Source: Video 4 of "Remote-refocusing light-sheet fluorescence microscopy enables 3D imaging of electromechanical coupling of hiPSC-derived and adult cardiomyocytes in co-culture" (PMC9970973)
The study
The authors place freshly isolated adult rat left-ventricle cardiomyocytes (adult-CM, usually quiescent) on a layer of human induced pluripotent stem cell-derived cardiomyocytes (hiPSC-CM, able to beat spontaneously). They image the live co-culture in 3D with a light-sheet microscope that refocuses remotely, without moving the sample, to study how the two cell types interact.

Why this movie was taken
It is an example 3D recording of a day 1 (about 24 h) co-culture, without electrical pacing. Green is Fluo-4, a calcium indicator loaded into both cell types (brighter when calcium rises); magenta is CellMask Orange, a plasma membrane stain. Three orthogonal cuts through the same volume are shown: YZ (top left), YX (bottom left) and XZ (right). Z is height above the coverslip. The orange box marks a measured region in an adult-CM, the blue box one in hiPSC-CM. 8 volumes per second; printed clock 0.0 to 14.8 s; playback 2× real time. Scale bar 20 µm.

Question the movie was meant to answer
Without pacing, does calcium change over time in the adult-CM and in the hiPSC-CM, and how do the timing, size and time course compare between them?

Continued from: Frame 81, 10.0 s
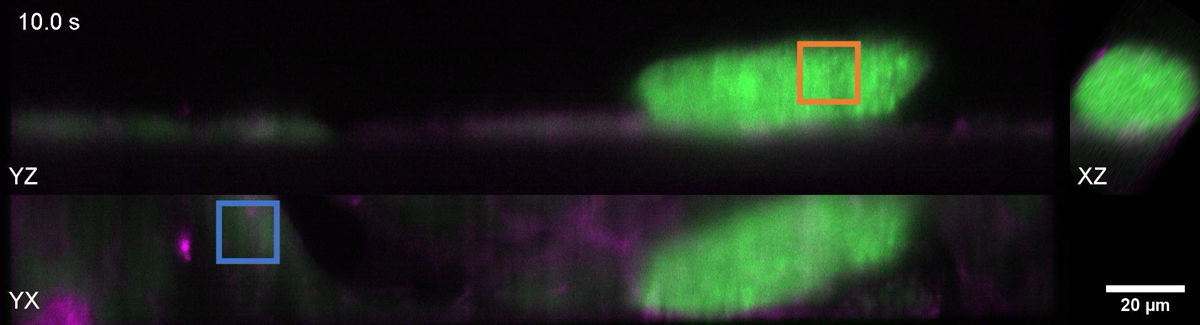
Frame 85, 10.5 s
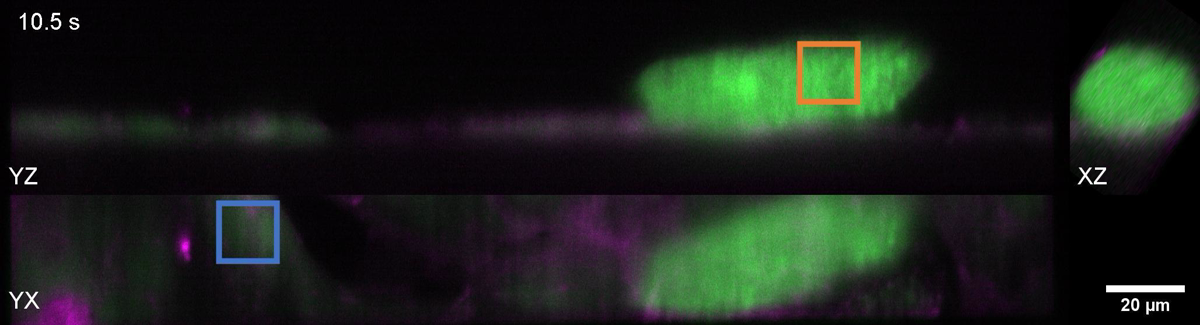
The adult myocyte clears the calcium from its second release while the hiPSC-CM reach the top of theirs. Fluo-4 in the orange box falls by about a tenth from 10.0 to 10.5 s, evenly along the rod and through its depth. The drawn boxes and CellMask hold steady, so this decline is real calcium removal by SERCA and sodium-calcium exchange. The presumed nucleus stands out again as the surrounding cytosol dims, as it did in the first beat. There is no new release, wave or shortening.

The hiPSC-CM in the blue box and left of the gap still gain a few per cent while the adult cell dims. Stray light from that bright cell, roughly 100 µm away, is therefore an unlikely source of their signal. This repeats the pairing of a falling adult transient with a slower, longer one in the sheet. A second pairing makes coincidence less likely and electrical coupling more plausible, but still leaves open which cell depolarises first.

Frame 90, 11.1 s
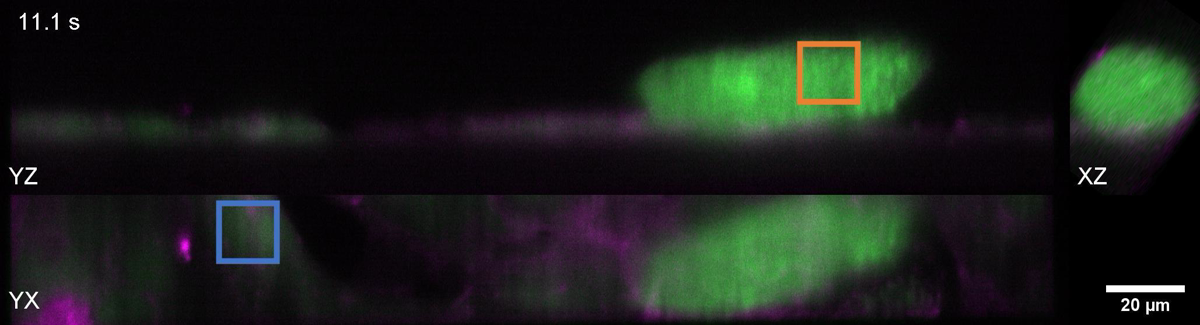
The adult myocyte is in the main fall of its second transient, while the hiPSC-CM are still near their peak. Fluo-4 in the orange box drops by more than a tenth from 10.5 to 11.1 s and passes half of its rise near 10.8 s, so about a third of its rise remains. SERCA and sodium-calcium exchange are still moving substantial calcium. The presumed nucleus stays brightest and declines later, and no wave, local release or shortening appears.

In the blue box and the sheet left of the gap the signal is almost level, at more than nine tenths of its rise, 1.7 s after the adult upstroke. At the same delay in the first beat, 5.5 s, the sheet left of the gap had already lost about a quarter. The second sheet transient is therefore slower to turn over, whereas the adult cell falls at least as fast as before.

Both beats keep the same pattern: shared onset, fast rise and earlier fall in the adult cell, slow and prolonged change in the sheet. That fits a shared electrical trigger, with each cell type's own calcium handling setting the time course.

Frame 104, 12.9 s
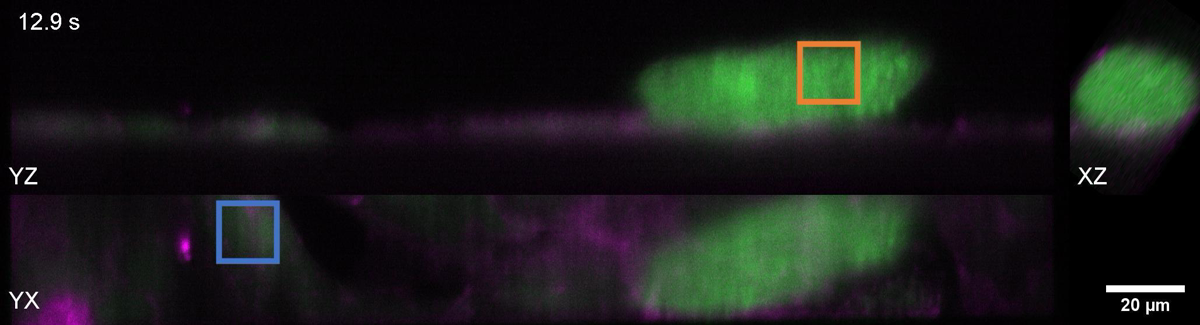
The hiPSC-CM now clear calcium from their second rise, and the adult myocyte completes its own. Fluo-4 falls by about a quarter in the sheet left of the gap and by a ninth in the blue box between 11.1 and 12.9 s, with no sudden step. The drawn boxes and CellMask hold steady, so a display change does not explain it. The sheet left of the gap still keeps about a quarter of its rise and the blue box about two fifths, so recovery takes longer than after the first beat. It is consistent with slow uptake and extrusion in immature cells.

The adult myocyte, including the orange box, dims by about a tenth and is close to its resting level by 12.9 s, with no release, wave or shortening. It is probably near diastolic balance and excitable again, so its silence suggests that no new stimulus has reached it.

If the spacing stays between about 4.5 and 5.6 s, the next upstroke would come between roughly 13.9 and 15.0 s. For now the evidence for coupling rests on two recorded pairings, with the leading cell unresolved.

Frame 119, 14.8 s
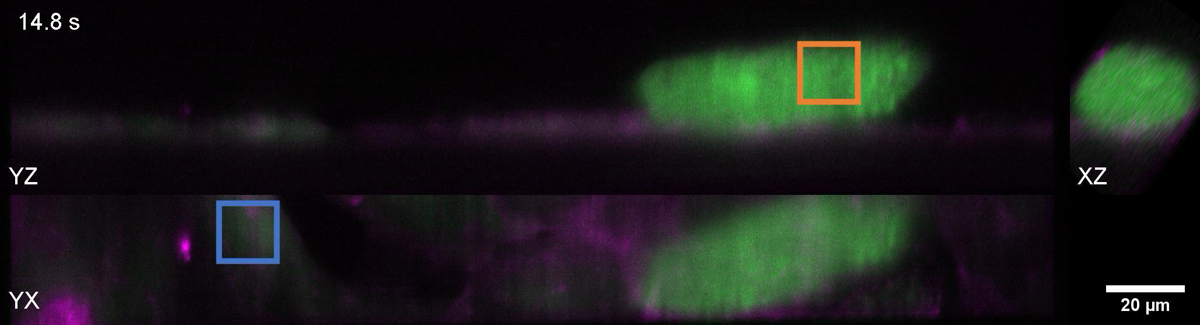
The co-culture ends at rest, with neither cell type firing between 12.9 and 14.8 s. Fluo-4 in the adult myocyte, including the orange box, stays level apart from flicker, with no wave or shortening, so calcium leak and removal are probably balanced. The hiPSC-CM in the blue box and left of the gap fade further and end within about a sixth of their rise above rest, completing a recovery slower than the one before 8.5 s.

At 14.8 s, 5.4 s have passed since the last adult upstroke. This exceeds the roughly 4.5 s inferred for the first interval but not the 5.6 s measured for the second, so it fits a slow, somewhat irregular rhythm.

Without pacing, then, calcium changed in both cell types. Twice they began to rise together, within about one volume: the adult cell reached most of its peak almost at once, and the sheet climbed for about a second and fell later. A shared electrical trigger is likely, perhaps hiPSC-CM pacemaking passed through gap junctions, but calcium alone cannot prove coupling or show which cell led.

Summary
Cardiomyocytes couple excitation to contraction through calcium: depolarisation opens L-type channels, ryanodine receptors release stored calcium, and SERCA and sodium-calcium exchange remove it. Here an adult rat myocyte lay on an hiPSC-CM sheet. The recording opened in a transient already under way: the adult cell was falling from the first volume, while the sheet stayed high for about a second and then fell. Both were near rest by 3.4 s. A shared beat began near 3.6 s. The adult cell brightened throughout within about one volume, too fast and evenly for a calcium wave, which suggests an action potential; it peaked at about 4.1 s and was half down by 5.3 s. The sheet started in the same volume, peaked at 4.6 to 4.9 s and was low by 8.5 s. The sequence repeated from 9.4 s, with the sheet peaking at 10.7 to 10.8 s and recovering more slowly, until about 14 s. The extra brightness at 9.9 s is a single change in display contrast; the two upstrokes are not affected. The adult cell never shortened.

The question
Largely answered. Without pacing, calcium changes over time in both cell types, and it rises together in them. Upstrokes came near 3.6 and 9.4 s, about 5.6 s apart, and the opening decline implies one about 0.8 s before recording. Onsets agree within about one volume (0.125 s). The adult cell does most of its rise in one or two volumes, peaks after 0.3 to 0.4 s and lasts 1.4 to 1.6 s at half height. The hiPSC-CM take about 1.0 to 1.4 s to peak and last 2.1 to 2.8 s. In displayed brightness the rise over rest is about 60 and 45% in the adult cell, 34 and 27% in the blue box, and about 65% in the sheet left of the gap, so the sheet's change is small in absolute brightness but not clearly smaller in proportion. Display scaling makes these sizes approximate. Repeated shared onset makes electrical coupling likely but does not show which cell led.

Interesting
First, the presumed nucleus peaked 0.1 to 0.3 s after the cytosol and reached half decay 0.3 to 0.4 s later, in both beats. A second patch along the rod also rose late, as a second nucleus might. A delayed nuclear transient is known in adult rat ventricular myocytes (PMC10705675). Confidence is high for the lag and moderate for its identity; a nuclear dye would test it.

Second, the adult transient took about a second or more to halve after its peak, slow for a rat myocyte. A longer action potential imposed by coupled hiPSC-CM, dye buffering, cool conditions or a day in culture could each explain it. Confidence is high for the slowness and low for the cause; the same dye in adult cells cultured alone, with voltage imaging, would separate these. The lack of shortening more likely reflects a myosin inhibitor than weak myofilaments: adult cells in this study's movie without para-nitroblebbistatin visibly move, and those in the treated one hardly do.

Third, the second sheet transient lasted about half a second longer than the first, while the adult one became slightly shorter and smaller. The longer preceding interval might lengthen hiPSC-CM calcium handling. Confidence is low with two beats; longer recordings comparing duration with interval would test it. The layer between the gap and the adult cell also brightened in each beat, only partly from scattered light, so excitation may pass along it.

